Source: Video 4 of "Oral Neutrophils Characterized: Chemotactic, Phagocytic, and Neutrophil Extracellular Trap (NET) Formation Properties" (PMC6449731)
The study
The authors compare human neutrophils collected from the mouth by oral rinse (oPMNs) with neutrophils from venous blood (cPMNs), all from systemically and periodontally healthy donors, testing chemotaxis, uptake and killing of microbes, and NET formation.

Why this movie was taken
It is one of four chemotaxis films (blood or oral cells, each with PBS or fMLP). Here oral neutrophils sit on a BSA-coated coverslip in an Insall chamber with 15 nM fMLP, a bacterial-type chemoattractant; its source is described as North, presumably the top of the frame. No fluorescent marker is described for this assay. Fifteen randomly chosen cells carry coloured numbers and circles; coloured lines are their tracks (MtrackJ). Filtered rinse samples can still contain some epithelial cells, bacteria and debris; the paper does not identify the long straight lines. 20x objective, filmed for 20 min at one image per 30 s; the file has only 20 frames, so its frame interval is uncertain. No clock. Scale bar 100 µm.

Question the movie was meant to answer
Do oral neutrophils move when fMLP is present, how far, and in any preferred direction?

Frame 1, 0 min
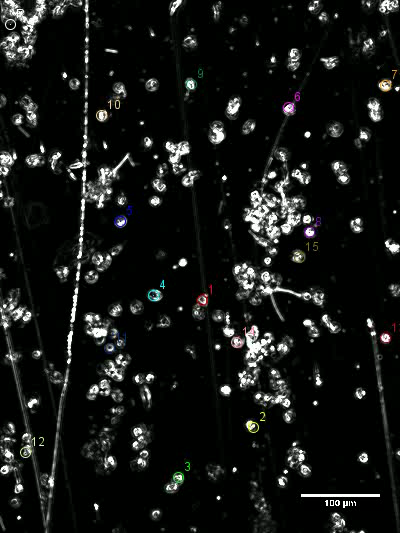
These are human neutrophils that have already left the blood and, as other work shows, crossed the gum epithelium into saliva, a journey that usually leaves them partly activated. The experiment asks whether they can still crawl toward a bacterial cue. In blood neutrophils, fMLP binds the formyl peptide receptor FPR1, and Gi signalling through PI3K and Rac drives actin assembly at a leading edge while myosin contracts the rear. A responsive cell flattens, elongates and moves up the gradient, here presumably toward the top of the field, gripping the BSA-coated glass through weak, short-lived adhesions.

At the start, most single cells, including most of the tracked ones, are compact and round, roughly 10–15 µm across, with bright, textured interiors that probably reflect granules and lobed nuclei scattering light. I see no consistent front-and-tail shape aligned toward the source, so the population does not look polarised yet. Many other cells sit in tight clumps, perhaps held together by activation-related adhesion, mucus or extracellular DNA; without a label I can't tell which. A branched filament projecting from one clump could be microbial or debris. Whether the cells are motile cannot be judged from a single frame.

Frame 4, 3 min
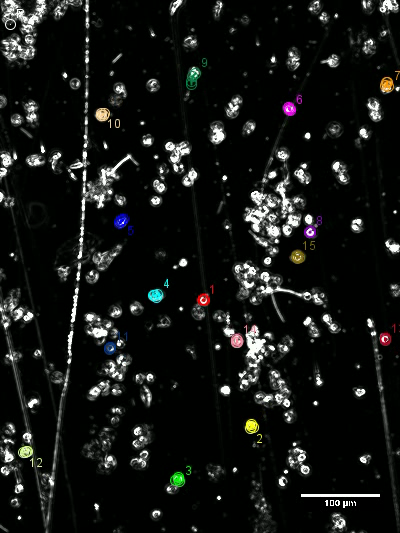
Only one of the tracked neutrophils is clearly crawling. Cell 9 moves about 14 µm, roughly one cell diameter, over three fairly steady steps toward the presumed fMLP source. Its neighbours stay put, so flow or stage drift is unlikely, and the cell is probably pulling itself along by actin-driven protrusion and rear contraction. At nearly 5 µm/min, if the frame timing is right, it is slow but within reach of a crawling neutrophil. The small fragment behind it stays in place as the cell leaves, so it is not a tail being carried along.

The other tracked cells shift by no more than a micron or three, and their positions pile up on the starting spot. They may be firmly stuck, unresponsive because of earlier fMLP exposure in the mouth, or dying; the gradient may also still be forming. One cell heading the right way shows that motility survives in some oral neutrophils, but does not establish chemotaxis. The clumps stay largely anchored, although a few neighbouring cells between them round up or rearrange slightly.

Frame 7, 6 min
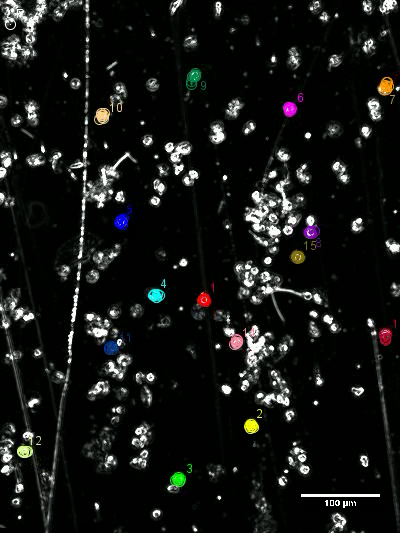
The only tracked crawler has stopped making headway: cell 9 stays within a few microns of where it was at 3 min, so its first run was a burst rather than sustained climbing. A cell that stalls like this has probably lost its dominant actin-rich front, or cannot release its rear. Desensitised FPR1 or a shallow gradient could also be responsible, and these frames cannot separate the possibilities.

Cell 13 edges roughly 5 µm toward the presumed source, while cell 7 slips about 4 µm the opposite way. Cell 8 gains one sideways mark at 5 min, but its bright rim stays where it was. There is still no shared direction.

Some untracked cells are livelier. One on the source side of cell 5 changes its lobes from minute to minute and creeps about 5 µm, which probably means working protrusion and contraction. A small, bright, compact body beside the central clumps becomes two-lobed at 4 min and lies about 11 µm further on by 5 min, mostly toward the source; it could be a neutrophil reaching and pulling across, but I cannot exclude debris breaking loose. Another cell on the source side carries a thin process that swings round rather than disappearing, so it may be an attached rod as easily as a protrusion. A free rod on the source side of cell 10 turns and shifts by about 10 µm, consistent with passive drift of a bacterium.

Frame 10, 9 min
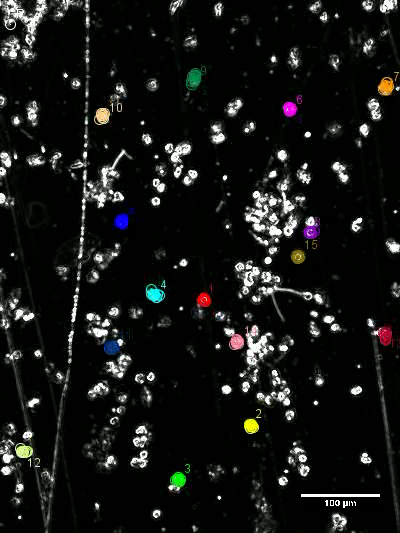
The tracked neutrophils stay close to where they began, and their one early crawler has lost ground. Cell 9 remains near its forward position until 8 min. By 9 min its newest mark falls between that position and its start, a slip of roughly half a cell diameter away from the presumed fMLP source. A neutrophil that settles back like this has probably retracted a front that its adhesions could not hold, or re-polarised weakly. This weakens the case that cell 9 was steadily following a gradient.

Cell 13 now reaches sideways: by 8–9 min bright material bridges the gap between it and a small bright body on the neighbouring line. This is probably a protrusion making contact, and it runs across the presumed gradient. Cells 4 and 12 each gain a single offset mark at 7 min without following it up, which could be brief extension and retraction or imprecise tracking.

The untracked cell near cell 5 keeps changing its lobes and edges toward the neighbouring clump, so at least one cell outside the tracked set is still working its cortex. Most clumped cells rearrange only slightly, as expected if they are bound together. The rod near cell 10 turns upright with one end at a small particle and fades by 9 min, probably by tilting or leaving focus; no neutrophil visibly pursues or engulfs it.

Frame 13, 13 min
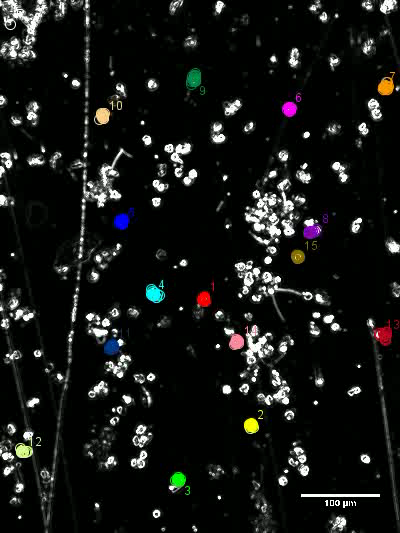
One untracked neutrophil now reaches a clump, while most tracked cells remain nearly in place. The many-lobed cell near cell 5 extends toward the adjacent clump and touches it at about 11–12 min, having crept several microns since 9 min. Its changing lobes make active crawling likelier than drift. It heads mainly sideways, so a cue or adhesion at the clump is a better guess than the fMLP gradient.

Two tracked cells also shift across the presumed gradient, in opposite directions. Cell 13 moves about half a cell diameter toward the body it had contacted, as if it attached there and pulled itself over. Cell 8 gains marks on its other side from 11 min, with its bright rim now showing there too, so this is probably a real displacement. Cell 4 gains further marks along the offset it first showed at 7 min, about 6 µm, obliquely toward the source. Flow or stage drift would move all of these the same way.

Cell 9 makes no new run and stays within its earlier track, so its burst has not resumed. It may have lost the ability to keep one dominant actin front, or may simply adhere too tightly; the movie cannot tell these apart. An upright rod remains on the source side of cell 10, beside the same small particle, with no neutrophil engaging it.

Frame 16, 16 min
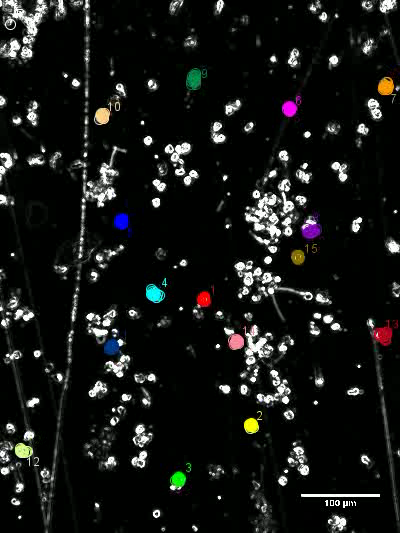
The untracked neutrophil near cell 5 completes its approach and merges with the clump by 15–16 min. It has travelled about 18 µm since the start, as far as cell 9's best run, so some oral neutrophils can crawl; its mainly sideways path into other cells does not show fMLP chemotaxis. Contact adhesion, or attraction to something in the clump, could explain its course, but neither is tested here.

The tracked cells start no run toward the presumed source. Cell 9 adds no new ground, and its marks now extend back to about 10 µm behind its furthest point, so most of its early gain is lost. Cell 8 reverses: its newest marks and bright rim lie on the clump-facing, source-facing side, opposite its shift at 13 min. Such back-and-forth suggests unstable protrusion or tugging by the neighbour it touches. Cell 12 gains further marks along its small sideways offset by 15 min.

Shape change continues without travel elsewhere. Far from the source, an untracked, compact cell elongates obliquely by 15–16 min yet barely relocates, probably because its cortex can protrude without coordinated grip and rear release.

The branched filament on the clump near cell 5 swings its free end sideways by roughly 9 µm, mostly after 14 min, while its base stays anchored. This coincides with the crawling cell joining the clump, so cellular tugging is possible, although passive bending would look the same.

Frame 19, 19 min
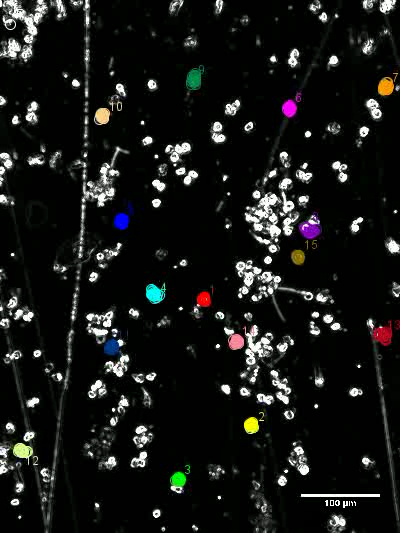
The tracked oral neutrophils end this interval much as they began, without a population-wide move toward the presumed fMLP source. Cell 12 adds a few microns to its sideways offset, and cell 8 a few more toward the side of the neighbouring clump; cell 9 never resumes its climb. The untracked cell that joined the clump near cell 5 stays there, so its crawl ended on contact with other cells. Near cell 2, another untracked cell that separated from its clump earlier has crept about 10 µm away from the source since 3 min while changing its lobes, which again argues against one shared direction.

Some untracked cells still change shape. The cell far from the source that had elongated obliquely gathers into a compact body with a thin process left behind, and another, stretched sideways at 16 min, rounds up with one small lobe. Cortical contraction after a failed protrusion would probably do this, but passive rolling or a slight focus change could contribute.

Over the film so far, a few cells make short excursions in differing directions while most hardly move. That argues against sustained chemotaxis here, but cannot separate desensitised FPR1, excessive adhesion, poor viability of many cells or a weak gradient. The blood-cell and PBS films are needed to help distinguish these.

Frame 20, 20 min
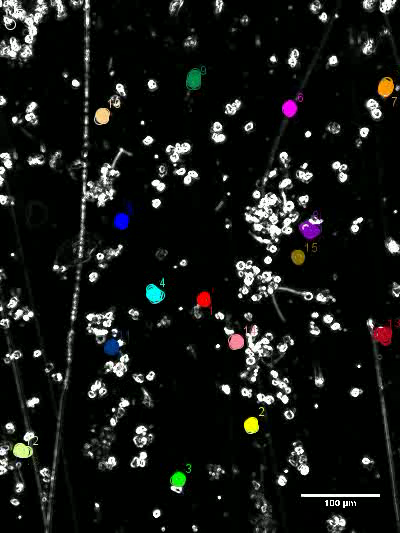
The oral neutrophils make no new run toward the presumed fMLP source in the last interval. Cell 9 holds its position, and the clumps keep nearly the same cell arrangement, so the cells are still not turning any local activity into travel up the gradient. The jumping numbers are annotation, not cell movement.

Cell 12 adds no clear further ground, so its sideways shift of about 6 µm over the film stands as weak protrusion or a nudge from a neighbour rather than chemotaxis. The branched filament near cell 5 swings its free end by about 5 µm back toward its earlier position while its base stays anchored and the attached cells barely move. That recoil suits an elastic strand bending passively, although a cell relaxing its pull on the base could also release it.

With no late recovery, a merely slow-forming gradient becomes a somewhat weaker explanation, although desensitised FPR1, tight adhesion and poor viability all remain possible.

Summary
Neutrophils chase bacterial formyl peptides when FPR1 signals through Gi, PI3K and Rac to build one actin-rich front, while myosin contracts the rear and adhesions grip and release; this is known from blood cells. The oral neutrophils here rarely turned that machinery into travel. At 0 min most single cells were compact, and many others sat in clumps. Among the tracked cells, cell 9 made the only clear run, about 14 µm toward the presumed fMLP source by 3 min. It stalled by 6 min, slipped back half a cell diameter by 9 min and about 10 µm by 16 min. Cells 4, 7, 8, 12 and 13 shifted several microns in differing directions; cell 13 reached sideways to a neighbouring body and pulled over to it, and cell 8 moved one way, then back. One untracked, many-lobed cell near cell 5 crawled about 18 µm, mainly sideways, and merged with a clump by 16 min. Other untracked cells elongated and rounded almost in place. Prior activation, desensitised FPR1, tight adhesion or poor viability could each explain the weak response; other work finds raised CD11b and other activation markers on oral neutrophils (PMC6109268).

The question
The oral neutrophils hardly move with fMLP present. Most cells shift from a few microns to about 10 µm; the longest excursions, by cell 9 and one untracked cell, are 14–18 µm. They share no preferred direction. Comparing 0, 6, 13 and 20 min shows this best. The companion films help: oral cells with PBS move equally little, whereas blood cells with fMLP mostly crawl toward the presumed source, by about 70 µm at the median. So the assay can reveal chemotaxis, and fMLP adds nothing visible here. Another study, in collagen, also found no chemotaxis of oral neutrophils along an fMLP gradient (PMC13757336). The movie answers clearly for this field, but it is one field with an uncertain frame interval.

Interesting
First, some untracked cells are plainly active without climbing the gradient: one crawls into a clump, and one far from the source stretches by 13–16 min and gathers up again by 20 min. This suggests a live cortex without a stable, gradient-aligned front. I am confident of the crawl and moderately sure of the cause. Actin and viability dyes, with latrunculin, would test it.

Second, many untracked cells look textured at 0 min but compact and sharply rimmed by 13–20 min. The oral-PBS film shows the same trend, so it is not specific to fMLP. They may be rounding, settling or dying, but confidence is low because a beaded line here blurs over the same period, as in a focus drift. Focus-locked imaging with membrane, DNA and death dyes would separate these.

Third, clumps stay together and gain a cell, and one near cell 5 anchors a branched filament whose free end swings out as that cell joins, then partly back. Extracellular DNA, mucus or microbial material may bind the cells and restrain migration. The anchoring is clear; the restraint is a guess. DNA, mucin and bacterial stains, then DNase or mucolytic treatment, would test it.

